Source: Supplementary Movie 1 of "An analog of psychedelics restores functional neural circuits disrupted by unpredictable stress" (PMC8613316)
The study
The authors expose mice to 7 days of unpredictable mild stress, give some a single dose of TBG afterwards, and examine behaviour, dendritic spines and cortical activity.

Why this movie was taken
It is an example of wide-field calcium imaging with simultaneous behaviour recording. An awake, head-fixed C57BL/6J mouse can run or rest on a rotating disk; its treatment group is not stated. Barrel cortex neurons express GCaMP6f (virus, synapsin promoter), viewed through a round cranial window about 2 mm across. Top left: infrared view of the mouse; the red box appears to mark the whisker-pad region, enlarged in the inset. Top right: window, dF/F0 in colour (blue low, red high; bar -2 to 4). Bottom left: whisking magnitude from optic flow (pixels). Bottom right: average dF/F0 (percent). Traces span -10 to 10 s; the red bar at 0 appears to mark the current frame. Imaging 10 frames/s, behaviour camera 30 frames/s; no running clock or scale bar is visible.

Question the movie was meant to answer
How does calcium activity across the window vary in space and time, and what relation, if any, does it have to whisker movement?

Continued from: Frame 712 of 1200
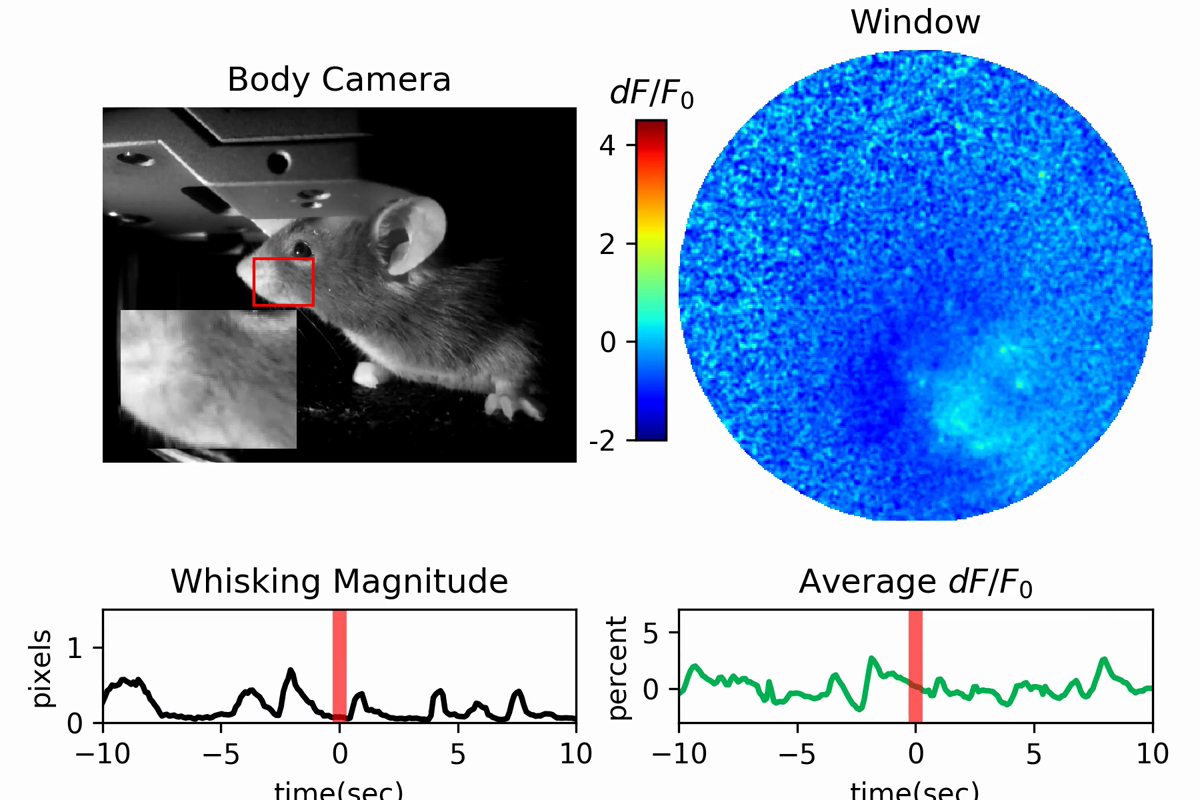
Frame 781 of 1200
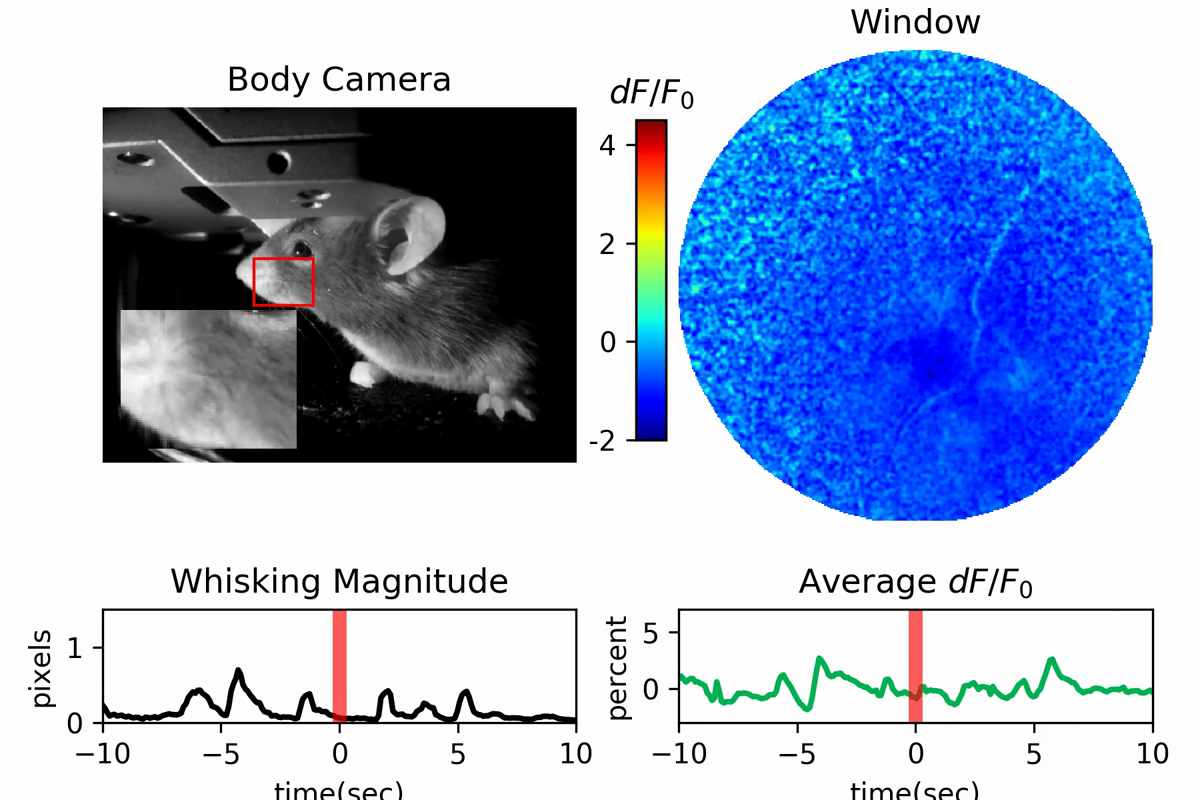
Barrel cortex neurons answer a brief whole-body twitch with a smaller recruitment, then return to a shared low state. The active tissue on the side flank fades within about 0.4 s, before anything moves, and a single compact group remains between low regions. At about 0.8 s the whisker pad, trunk, ear and paws jerk together. Within about 0.2 s much of the window lifts and a broad lower-edge band becomes strongest, bringing the mean to nearly 0.8% about 0.3 s after the twitch.

As before the larger bout, calcium is low when movement starts and the shared rise follows at once, here strongest along the lower edge. Whiskers and body again move together, so whisker feedback, posture signals and arousal cannot be separated. The smaller response accompanies a smaller movement, but the less negative starting level also leaves less to recover.

The band shrinks to a lower-edge focus that outlasts most of the bout, then fades as the mean reaches about -0.8%. Vessel outlines again brighten against dimmed tissue, though motion may add to them.

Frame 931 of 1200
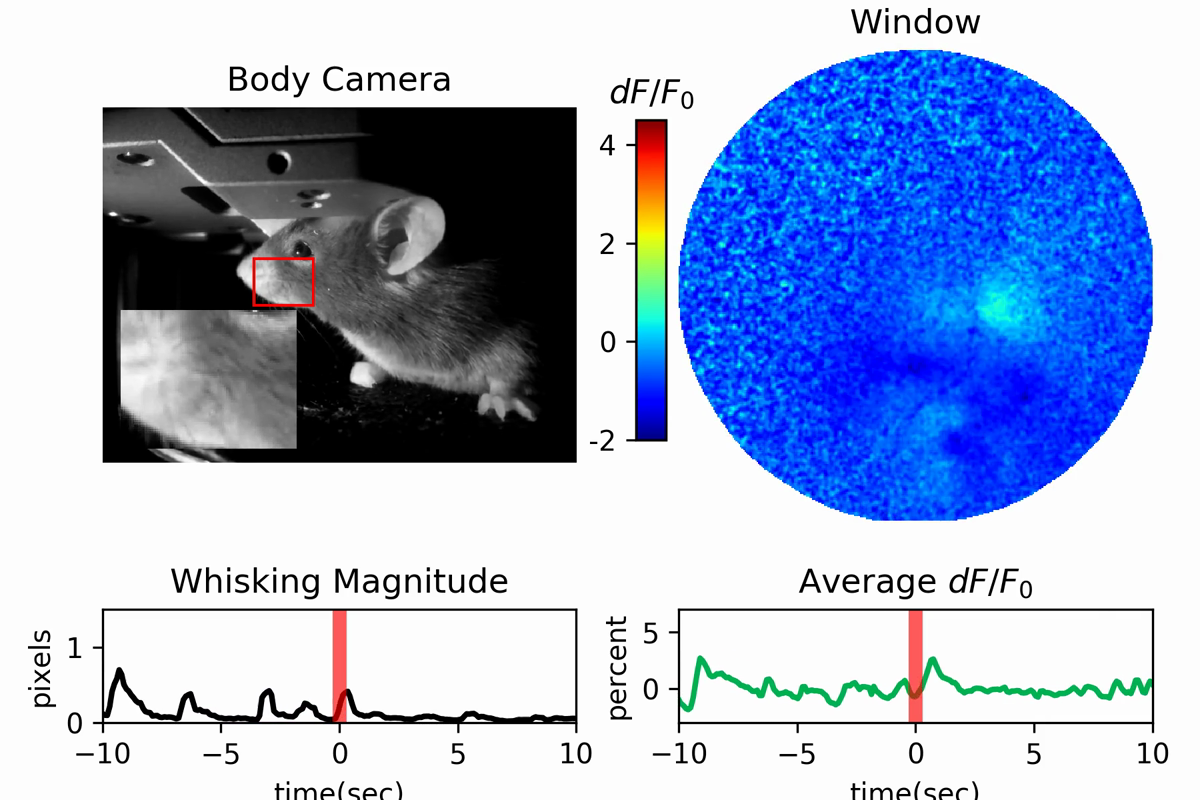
Barrel cortex neurons answer further whisking bouts with new local patterns and only weak changes in the mean. Over 5 s, a weak central group rises with the whiskers still while the lower edge sinks. That group fades too, and the mean is near -1.3% when the whisker pad and body jerk together. The lower edge now lifts only briefly, to just above its usual level. A central group follows about 0.5 s after the jerk, then a group on the opposite flank exceeds 1 and peaks about 1 s after it, as the lower edge sinks again, staying near -1.5 through the next small bout. The lower edge therefore does not dominate this response as it did the last; inhibition or withheld input probably limits it.

After the small bout, activity shifts weakly toward the side flank, then a group between the centre and opposite flank lifts the mean to about 0.7%, nearly 1 s after the whisking peak, before it fades. Now a compact group toward the upper side flank stands out while the mean is still negative. The whisking trace is climbing, but the whisker pad has not clearly moved, so this group activates before visible movement.

The first bout lifts the mean from about -1.3% to only about 0.5%, with no sharp window-wide peak.

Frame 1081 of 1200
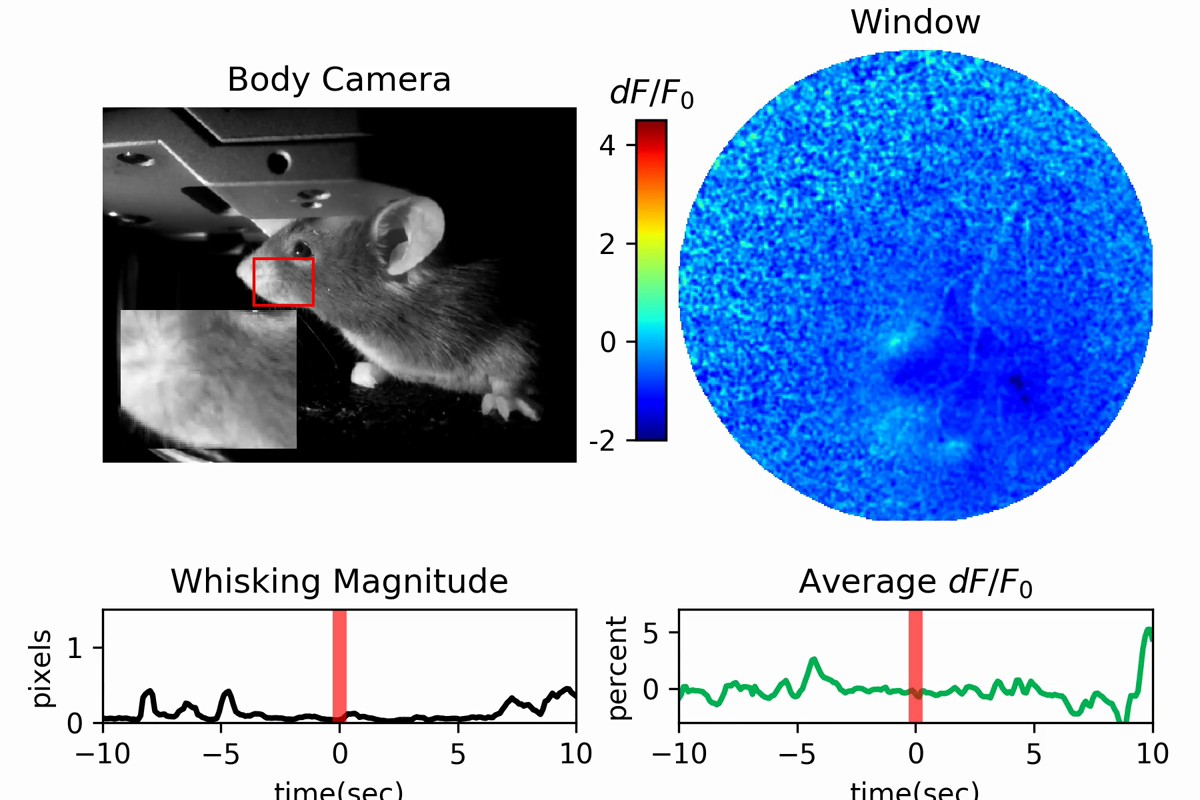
Barrel cortex neurons answer this bout with a wide recruitment, then return to small, shifting local events as the mouse falls still. The whisker pad and body jerk about 0.1 s into the interval. By about 0.6 s, the compact flank group has been overtaken by a broad lower-edge band reaching nearly 2, with smaller foci toward the centre. The lower edge had been held low, so released inhibition or renewed input, with arousal, could explain the switch. The mean peaks near 2.5% about 0.4 s after the whisking peak, and vessels look dark against the brightened tissue. The bout about 3 s earlier, with similar whisking and a similar jerk, brought the mean only to about 0.5%, and from a lower start, so movement size alone does not set the response; circuit state or arousal probably contributes.

Over the next 1.7 s the band breaks up and one side-flank group stays active, about 1.2 at its tiny central spot, with the whiskers almost still and the mean near zero. Activity then passes weakly to the lower edge and opposite flank, and the side site is now the lowest, near -1.8. Synaptic fatigue or withdrawn drive could do this. A flat mean again hides local reversals.

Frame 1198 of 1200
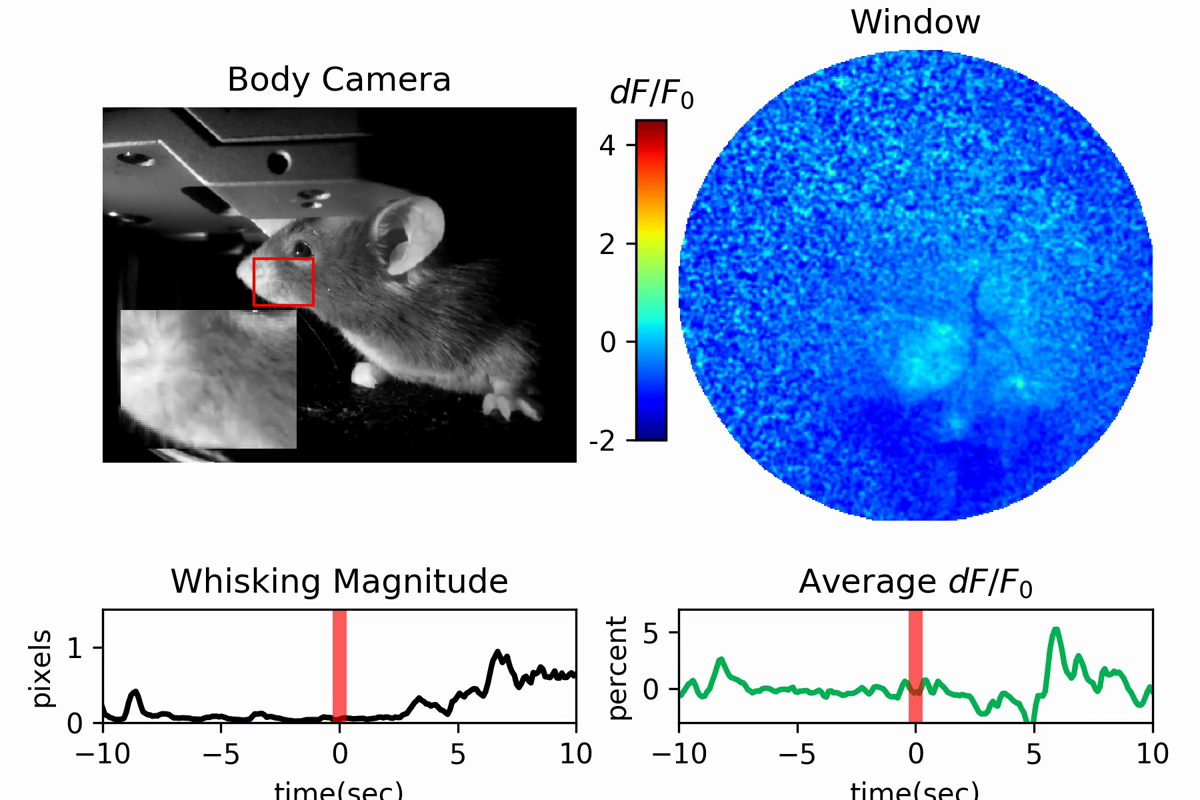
Barrel cortex neurons generate two more local sequences, including a broad event, through nearly 4 s with whiskers and posture almost still. The side flank, lowest at the start, recovers and flares to nearly 1 about 2.1 s in; within about 0.3 s the activity sweeps from there to the centre and fades, lifting the mean only to about 0.2%. Around 3.3 s a broad region spanning the centre and side flank rises toward 1 while the lower edge falls to about -1.5, and the mean reaches only about 0.6%. It then contracts to a compact focus of about 0.3 mm. Recurrent or thalamocortical drive spreading through neighbouring tissue, with local inhibition or withdrawn input at the lower edge, probably shapes this, though hidden arousal changes remain possible.

One tiny side spot has switched from darkest to bright, consistent with a few strongly expressing neurons, though motion could do the same.

On the plotted trace beyond this frame, the mean falls below -2.5% while whisking is already raised, then tops 5% about 0.8 s before whisking reaches its maximum of nearly 1, and declines while whisking stays high. Whisking and calcium are thus related, but movement size alone does not set the response.

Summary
Barrel cortex receives whisker signals through brainstem and thalamus, along with input from other cortical areas and arousal systems. Here GCaMP6f reports calcium pooled across many neurons and their neuropil, mostly in the strongly expressing quarter of the window. Over 40 s, local groups on the side flank, lower edge, centre and opposite flank took turns being active, often while neighbours fell below their usual level, including when the whiskers were still (about 3.5-7.5 s and 36-40 s). Every clear bout involved at least some body movement, often a whole-body jerk. A bout at about 1.7 s was followed by a mean rise to about 0.5% within 0.4 s and a larger one, near 1.6%, at 2.9 s. The plateau bout from about 13.7 s recruited groups in sequence, with the mean near 2% at 14.5 s. The mean fell to about -1.1% by 18 s and -1.8% at 21.4 s, while the mouse was still. A jerk at 21.5 s brought wide recruitment, nearly 2.6% at 22 s, which the side flank joined fully only by about 22.7 s. Similar jerks at 27.8 and 31.1 s gave about 0.5% and 2.5%. Recurrent excitation, local inhibition and changing thalamic or arousal-linked input probably shape this activity, but none was measured.

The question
The movie answers partly. Activity is patchy and changes within a few tenths of a second, with compact foci, bands, opposing local changes and occasional window-wide rises or troughs (frames 49-52, 106, 628-670, 712). Whisking is related to it: after all nine visible bouts the mean rose within about 1.2 s, by roughly 1 to 4 percentage points, and over the movie the two traces correlate at about 0.6 with calcium some 0.4 s later. The relation is loose, because comparable local events and mean rises of 1% occur without whisking (106-256, 1198), the leading group varies, and similar bouts give unequal responses (781-1081). Fine timing cannot be read from the whisking trace, which is smoothed and starts to climb about 0.3 s before the whisker pad moves; at the largest recruitment, movement and the calcium lift began within one calcium sample of each other. Cause is not shown: whiskers and body move together, as in the twitches linked to arousal in other work (PMC13326863), and one unaveraged recording allows no test across animals. Brain motion and blood absorption may contribute; in other work an activity-independent fluorophore changed by about 1% at movement onset (PMC12119086). Weak signal across much of the window limits the map.

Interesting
1. A deep shared trough preceded strong recruitment (frames 643-670), and the trace beyond the last map falls below -2.5% before exceeding 5%. Collective silence may prime the circuit, or arousal may set both. Confidence is low: the bout near 28 s also began from a trough but responded weakly, and the one near 31 s responded strongly from a milder low. Pupil tracking, local field potentials and haemodynamic correction would test this.

2. Neighbouring groups repeatedly reversed, and the side flank often led small bouts yet joined the largest recruitment last (frames 256, 436, 595-628, 670-712). The reversals are clear; lateral inhibition as their cause is uncertain, since spreading excitation, shifting input or blood absorption could contribute. Mapping barrels by single-whisker stimulation, then imaging or silencing interneurons, would test it.

3. Spots about 0.04 to 0.08 mm across recurred at fixed sites, some while surrounding tissue dimmed (frames 406, 643-646, 1198). They may be a few strongly expressing superficial neurons. Confidence is low, because vessel edges and motion lie nearby. Two-photon imaging at those sites, with motion correction and a calcium-insensitive label, would decide.

